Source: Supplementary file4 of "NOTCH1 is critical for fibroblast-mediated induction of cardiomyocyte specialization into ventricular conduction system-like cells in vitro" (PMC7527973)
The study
The authors isolate ventricular cells from one-day-old Wistar rats and grow cardiomyocytes alone, with cardiac fibroblasts, or in medium conditioned by fibroblasts or mesenchymal stem cells. They test whether fibroblasts influence cardiomyocyte specialization towards ventricular conduction system cells.

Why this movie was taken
The text does not describe it. The on-screen label "Cardio" suggests the cardiomyocyte-enriched culture (about 80% cardiomyocytes by day 7, with other heart cells present), probably the reference for other conditions; this is an inference. The image looks like transmitted-light (phase-contrast type) microscopy with no fluorescent marker, so the colours report no molecule and cell types are not marked. It is a single view, apparently a monitor filmed by a camera: the screen's dark borders show in the first frame, and by the last frame the same field is enlarged and labelled, so some apparent shift may be camera or editing. Culture day, stimulation, frame interval, playback speed and scale are not given.
Question the movie was meant to answer (inferred): do cells in this culture move or change shape over the recording, and if so where, how often and how regularly?

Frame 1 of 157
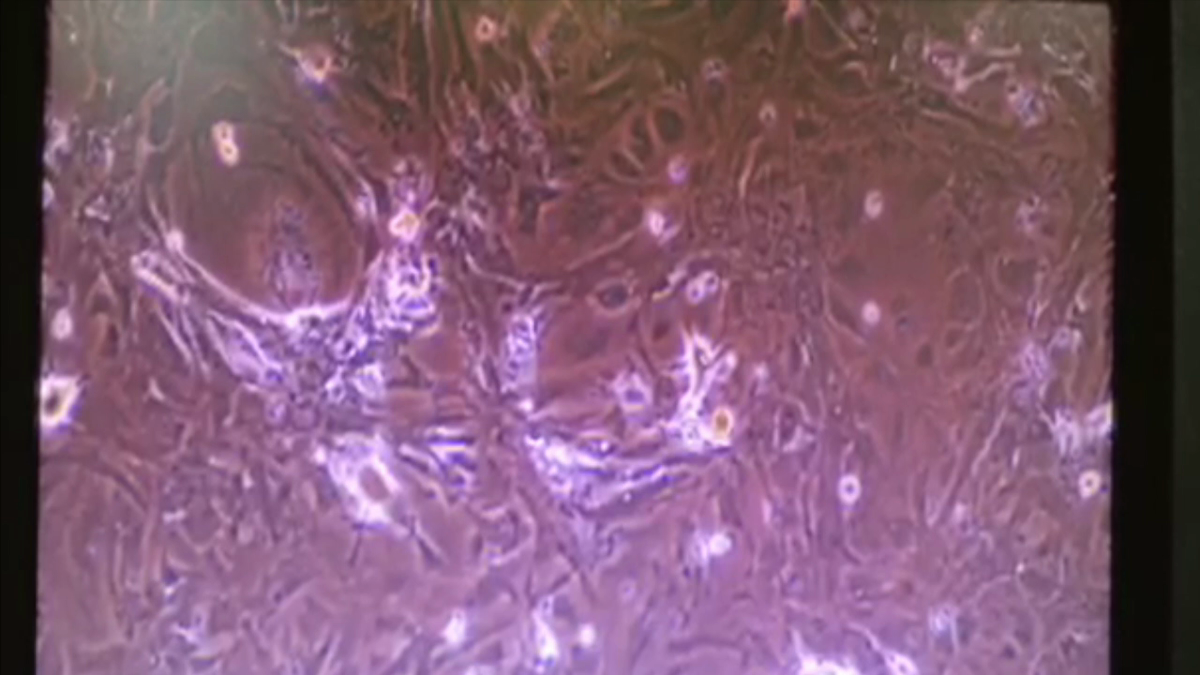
Newborn rat ventricular cells have settled here into a nearly continuous sheet, the kind of culture in which cardiomyocytes can beat by themselves. In such cultures, some immature myocytes depolarise spontaneously; the action potential opens L-type calcium channels, calcium released from the sarcoplasmic reticulum lets myosin pull on actin, and reuptake relaxes the cell. Gap junctions pass the excitation on, so coupled myocytes shorten together and tug passively on neighbours, including fibroblasts, which do not beat themselves.

The sheet is uneven: elongated and polygonal cells press against one another, while thicker, phase-bright strands and clumps form a branching ridge across the middle. These are probably heaped myocytes, though without a marker their identity is a guess. One ridge curves around a broad, thin area with a granular centre, probably a very flattened, well-spread cell with organelles gathered around its nucleus. Scattered round, refractile cells sit on or in the layer, and are probably loosely attached, dying or dividing.

The cells are thus attached, spread and in contact, so coupling is possible, but one frame cannot show contraction. The test is whether thick strands and surrounding cells shorten and recoil repeatedly, in step or independently; camera shake would instead move everything together.

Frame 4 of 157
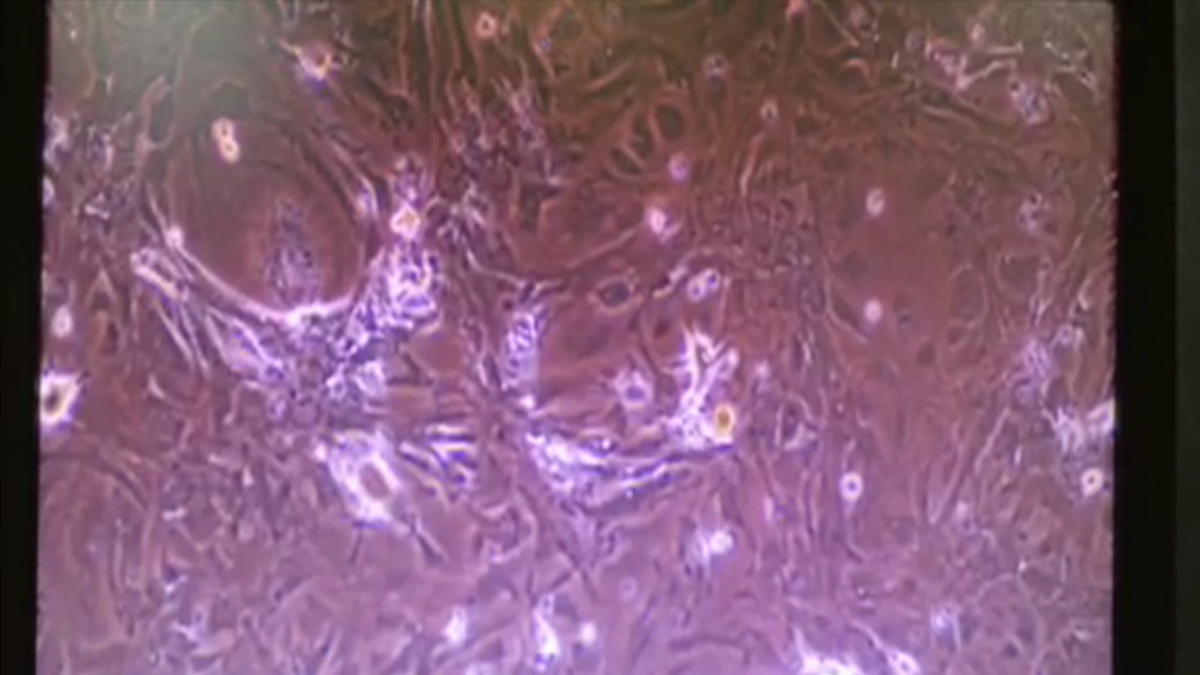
The myocytes along the arched ridge are already moving: over these four frames the ridge gives way and begins to draw in again, which is the first hint of contractile activity. The spindle-shaped cells under one limb of the arch move away from the opposite limb by nearly 2% of the distance between them, and the lowest part of the arch sinks slightly away from the granular centre of the broad, thin cell. By frame 4 the two limbs have started back toward each other. The monitor's edge and the cells beside it also shift, which is camera movement, but that cannot change the spacing between two limbs of one ridge.

If the parting is relaxation, calcium would be going back into the sarcoplasmic reticulum and cross-bridges letting go, so that stretched neighbours and adhesions pull the strand long again. Nothing here reports calcium, and one small excursion is not yet a beat. The test is whether the limbs close and part again at the same site.

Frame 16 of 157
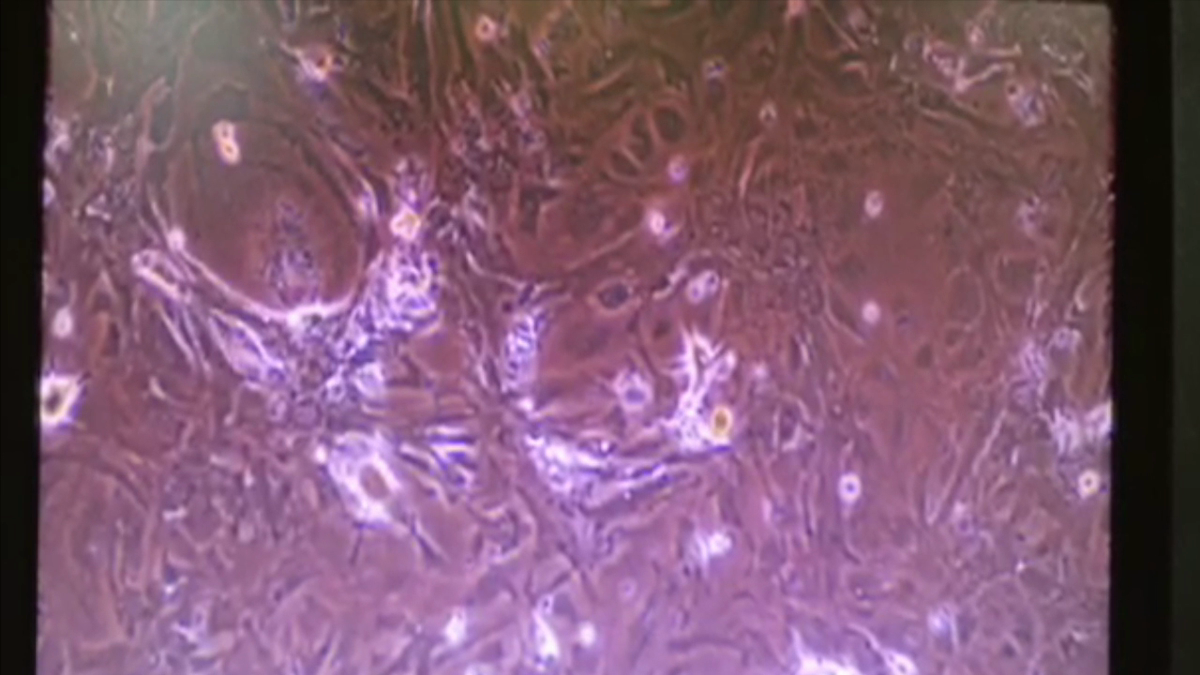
The ridge beats: its myocytes draw together, let go and draw together again within this interval, so shortening and recoil now repeat at one site. The two limbs of the arch come closest near frames 7 to 8, part again around frames 10 to 13 and close once more at frame 16, about nine frames per cycle. Each time, the spindle-shaped cells under one limb and the opposite limb move toward each other by about 3% of their separation, while the lowest part of the arch rises toward the granular centre of the broad, thin cell. That centre stays where it is, and so do some scattered rounded cells, so this is local deformation and not camera movement.

The drawing-in is probably the shortening phase: an action potential admits calcium, calcium release engages myosin on actin, and reuptake then lets the stretched layer recoil. Cells pulled in opposite directions toward the same stretch of ridge fit a strand shortening along its arc. Which of them generate force, and which are only tugged, is not shown by movement alone.

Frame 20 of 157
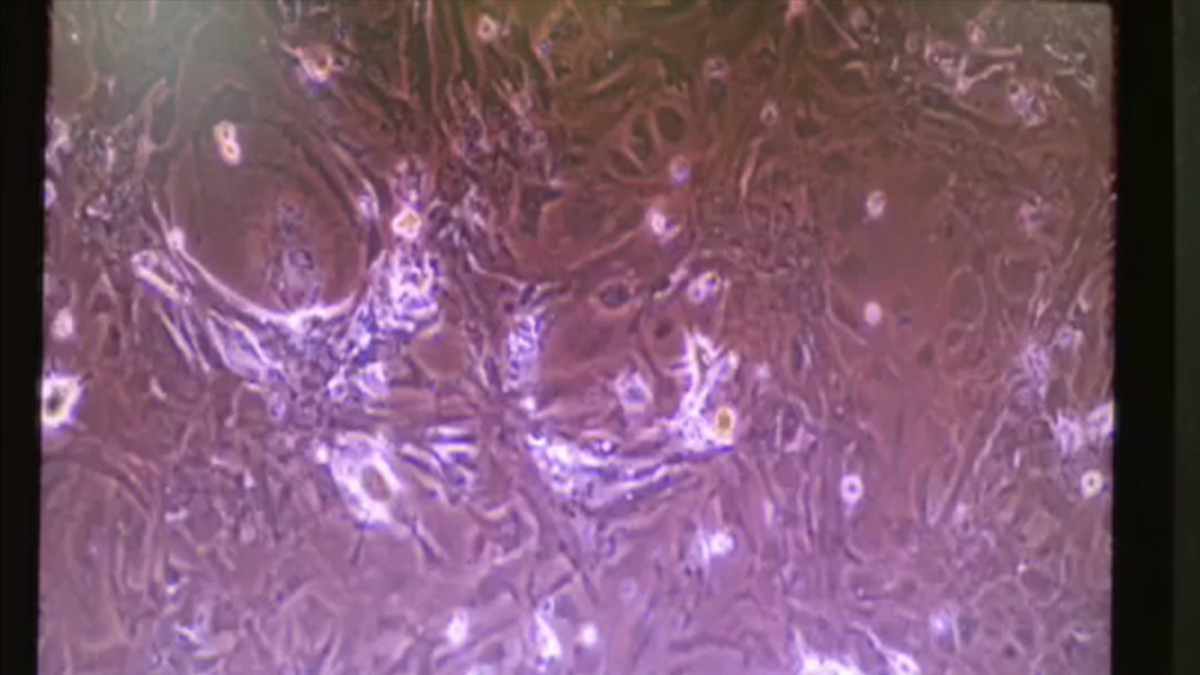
The ridge relaxes: from its tightest state at frame 16 its limbs part steadily and reach their widest spacing by frame 20. The spindle-shaped cells under one limb move away from the opposite limb by about 3.5% of their separation, and the bottom of the arch drops back from the granular centre of the broad, thin cell. These are the attached cells that should be pulled and then released if the ridge is contracting, and this is the release.

In the last frame the ridge also looks crisper, but fine detail sharpens across the whole sheet at that moment, so this part is image quality. Relaxation probably follows calcium reuptake into the sarcoplasmic reticulum, with the return stroke driven by passive recoil: the limbs go back to their places because adhesions and stretched neighbours store the work done on them. The arch keeps its smooth curve even when slack, so some steady tension probably remains between beats.

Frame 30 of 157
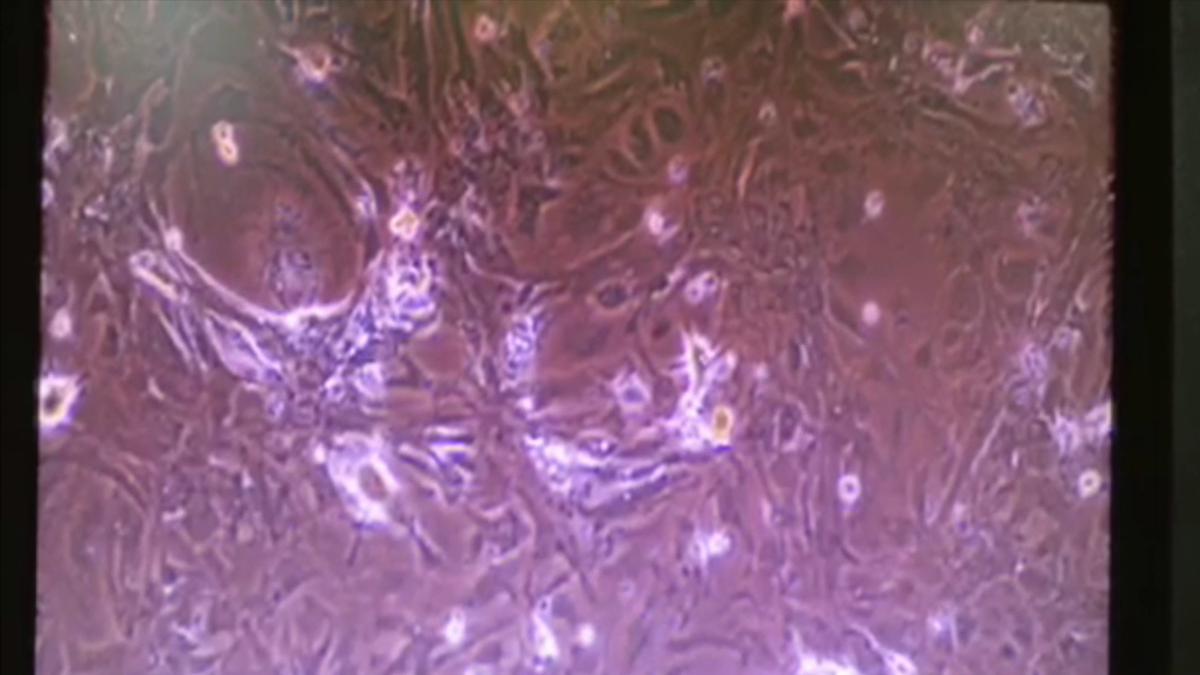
The ridge completes one whole beat here, starting and ending in the relaxed state. Its limbs are apart at frames 20 to 21, draw together to their closest near frame 25, and are apart again by frames 29 to 30. A comparison of the first and last frame alone would miss the contraction, because the myocytes have returned to the same length. The spindle-shaped cells are pulled toward the opposite limb and then released, and the bottom of the arch rises toward the granular centre and drops back.

The small sideways displacement shared with rounded cells on both sides and with the monitor's edge is camera movement on top of the beat. The return to the same resting spacing suggests an elastic cycle without lasting shortening, as expected if cytosolic calcium is cleared before the next action potential. What starts each beat, a pacemaking cell in the ridge or excitation arriving from elsewhere, is not visible.

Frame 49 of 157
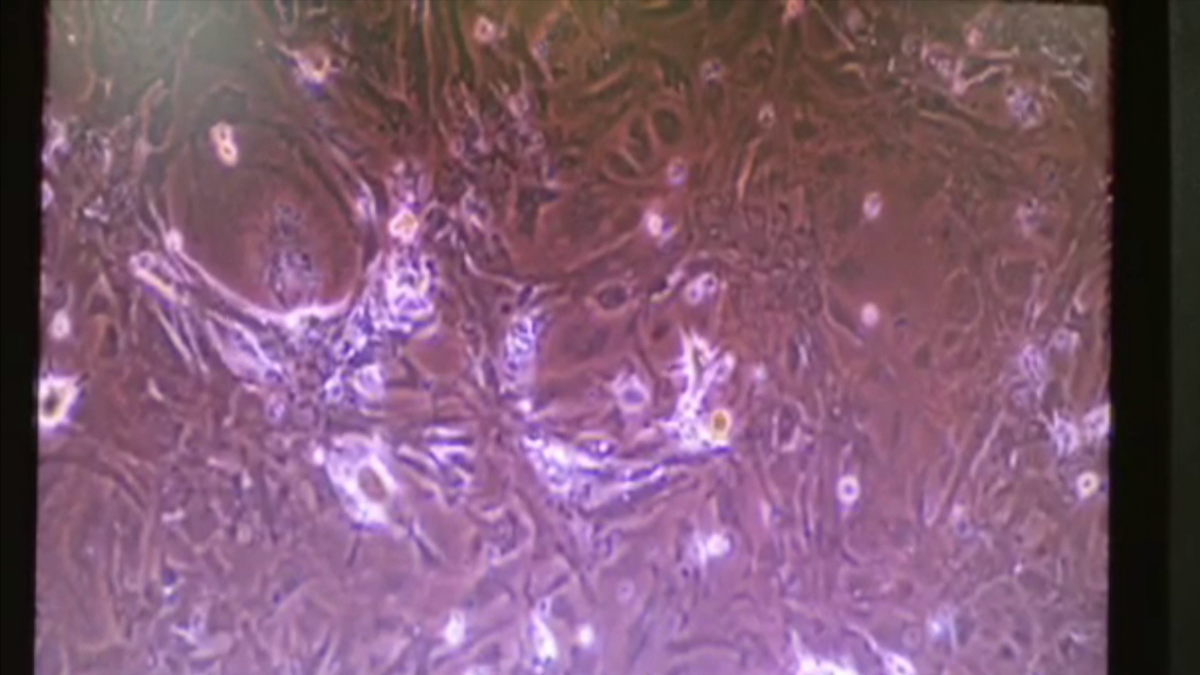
The ridge keeps beating, with its limbs closest near frames 33 and 42 and drawing in again as the interval ends. The gap between beats stays near nine frames, so the rhythm looks regular, not intermittent. The second thick clump works in the same rhythm: its upright branching part and the polygonal cell beside it move toward each other and part once per beat. Their swing is less than half that of the ridge, and some rounded cells elsewhere stay put.

Clump and ridge reach their extremes within about one frame of each other. In other cultures gap junctions carry the action potential between myocytes, and such near-synchrony across separate clumps fits that, although a tug through the sheet could also move distant cells. Cultured neonatal rat myocytes have been reported to beat about 129 times a minute [PMC3440323]. At an ordinary video rate in real time, nine frames per beat would be roughly three beats per second, fast but plausible; the frame interval is not stated.

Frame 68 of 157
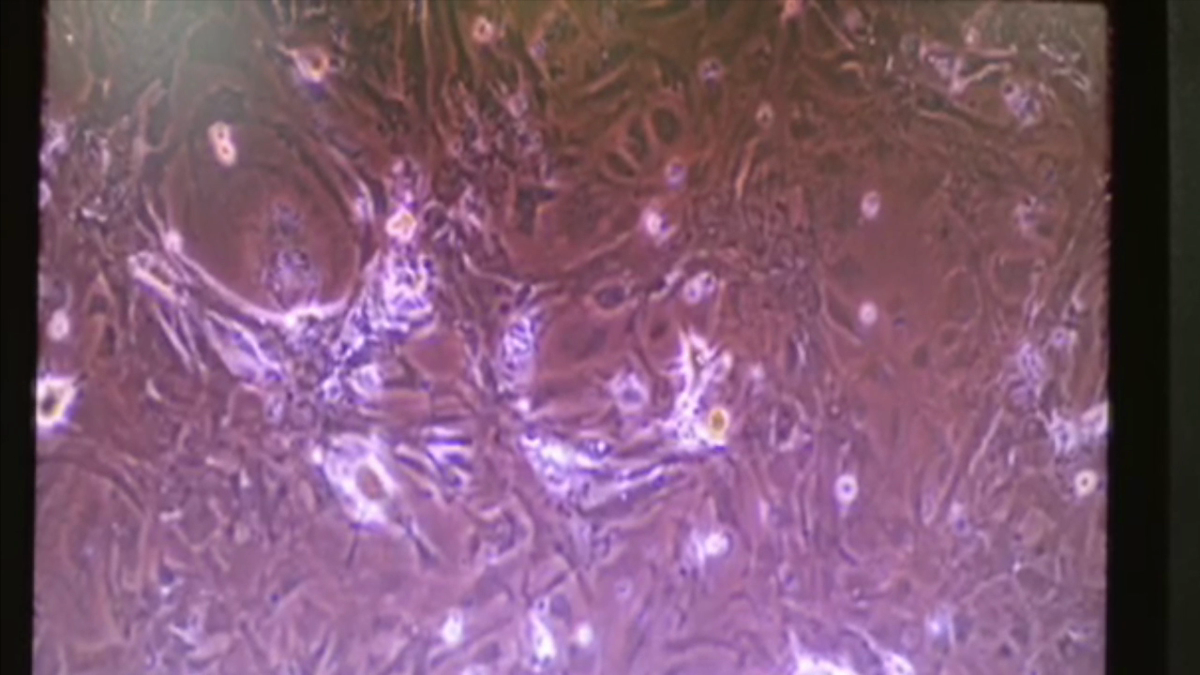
Three more contractions pass along the ridge, with the limbs closest near frames 50, 60 and 68, bringing the count to eight. The stroke is about the same each time, near 3% of the distance between the spindle-shaped cells and the opposite limb, so the beat neither fades nor builds up. The interval ends with the ridge drawn in: the bottom of the arch has risen toward the granular centre of the broad, thin cell, which itself does not move.

A steady stroke suggests that each action potential releases a similar amount of calcium and that the sarcoplasmic reticulum refills between beats, though nothing here measures calcium. The still granular centre beside a moving rim is informative. The rim of the thin cell must be compressed and re-stretched with every beat, while its thick middle, probably the nuclear region, is held by adhesion to the dish. That fits a passive or weakly contracting cell being tugged at one edge by the ridge.

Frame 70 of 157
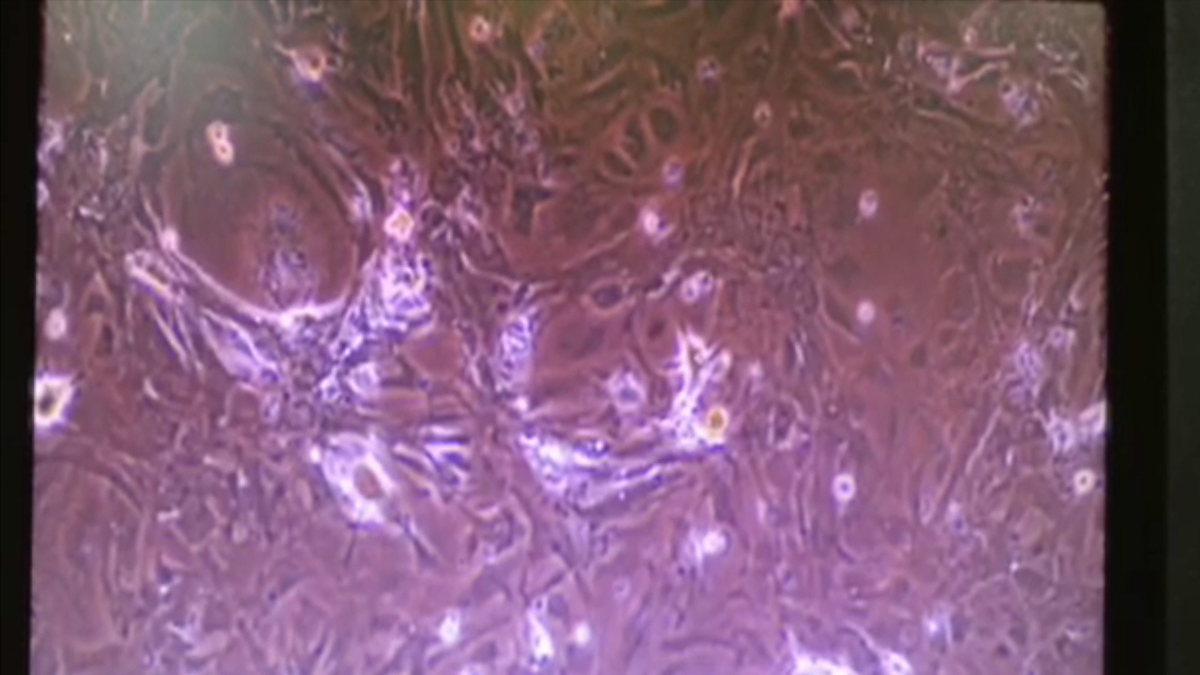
The ridge begins to relax: having been drawn in at frame 68, its limbs part by just over 1% of their spacing within two frames. The spindle-shaped cells move away from the opposite limb, and the bottom of the arch starts to drop back from the granular centre of the broad, thin cell. The whole layer also shifts together with the monitor's edge, which is camera movement and does not account for the change in spacing.

This is the first part of the return stroke, probably as cross-bridges detach and the stretched neighbours pull the strand long again. So short an interval holds only a fraction of a beat and says nothing new about its rate.

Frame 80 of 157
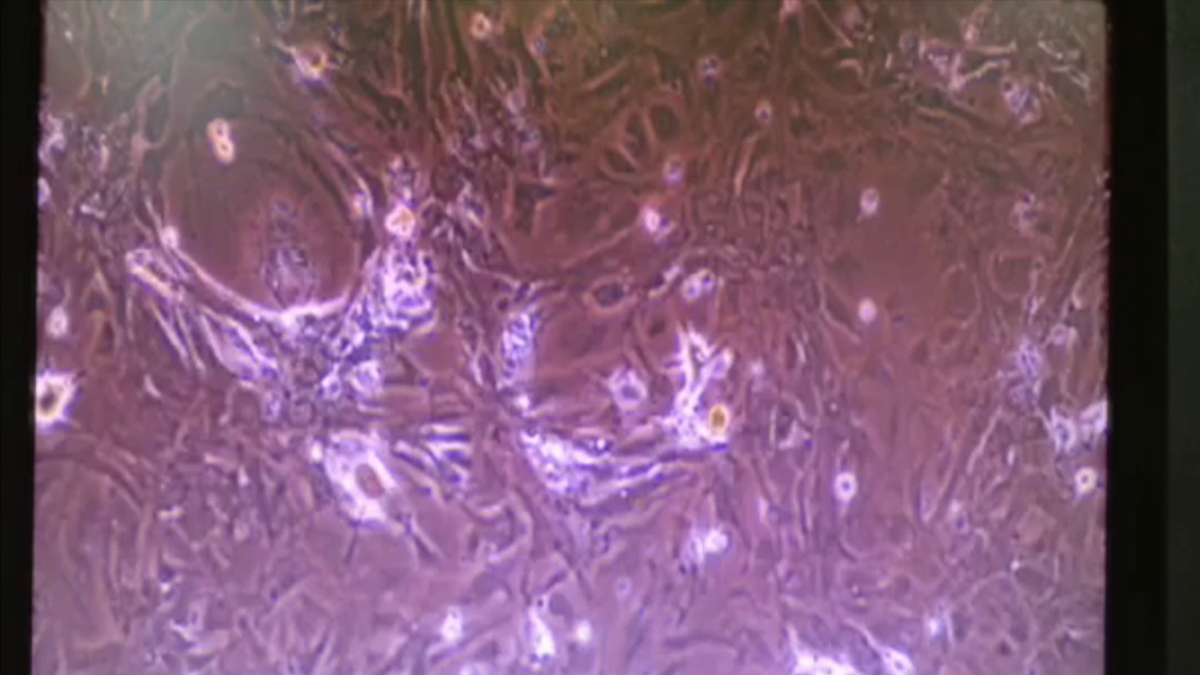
The ridge finishes relaxing and then beats once more as the recording passes its midpoint. Its limbs reach their widest spacing near frame 73, draw together near frame 77 and are nearly fully apart again at frame 80. The spindle-shaped cells are pulled and released with them, and the bottom of the arch rises toward the granular centre and falls back. Cell outlines look crisper at the end, but this happens across the whole sheet and is image sharpness.

The second thick clump swings in the same rhythm with a smaller stroke. Several sites moving almost together favour excitation that spreads through the sheet over one isolated beating cell. The scattered rounded cells differ: some barely move relative to the camera-corrected layer, so the pull fades with distance from the thick strands or meets firmly attached cells.

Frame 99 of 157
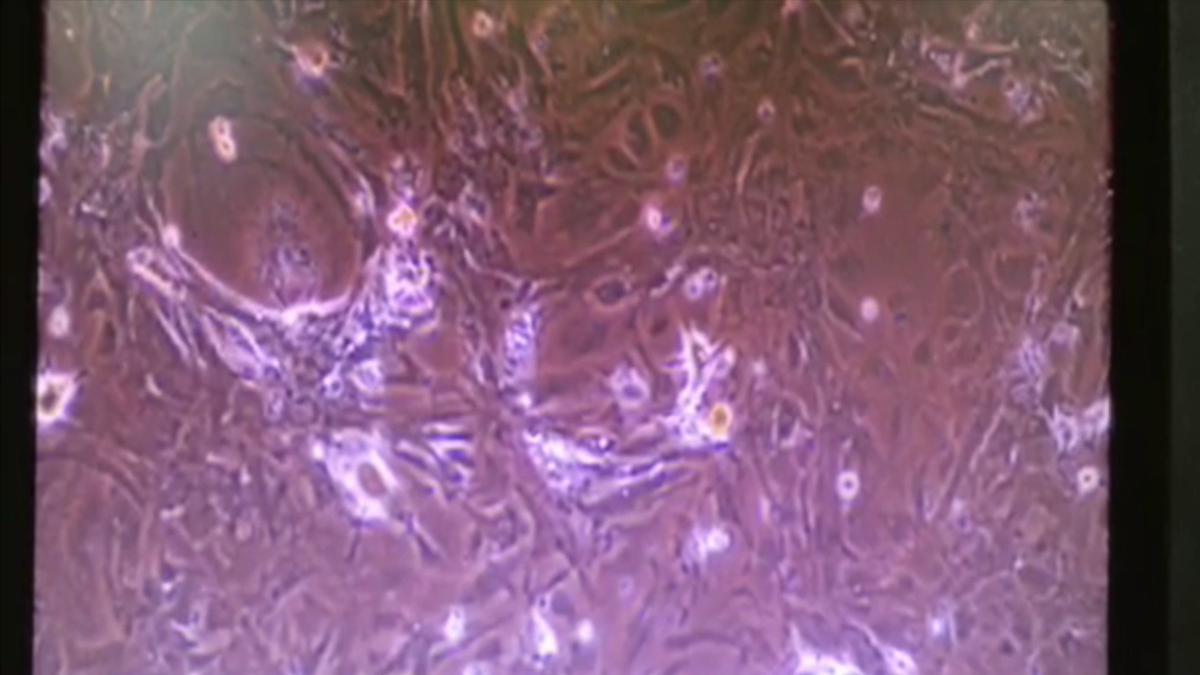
The ridge beats twice more, closest near frames 86 and 95, and is relaxed again at frame 99. The rhythm therefore holds at about nine frames per beat nearly two thirds of the way through. The granular cluster near the monitor's edge, far from the ridge, also moves to and fro in this rhythm, and so does a rounded cell beside it, though their stroke is only about a third of that of the ridge's spindle-shaped cells. The long spindle-shaped cells running from the cluster hardly move.

Movement this far away, with nearly still cells in between, is unlikely to be a simple pull transmitted from the ridge, which should fade steadily with distance. Local myocytes near the edge, excited in step through coupled neighbours, explain it better, although no marker identifies them. The larger displacement shared with the monitor's edge is camera movement.

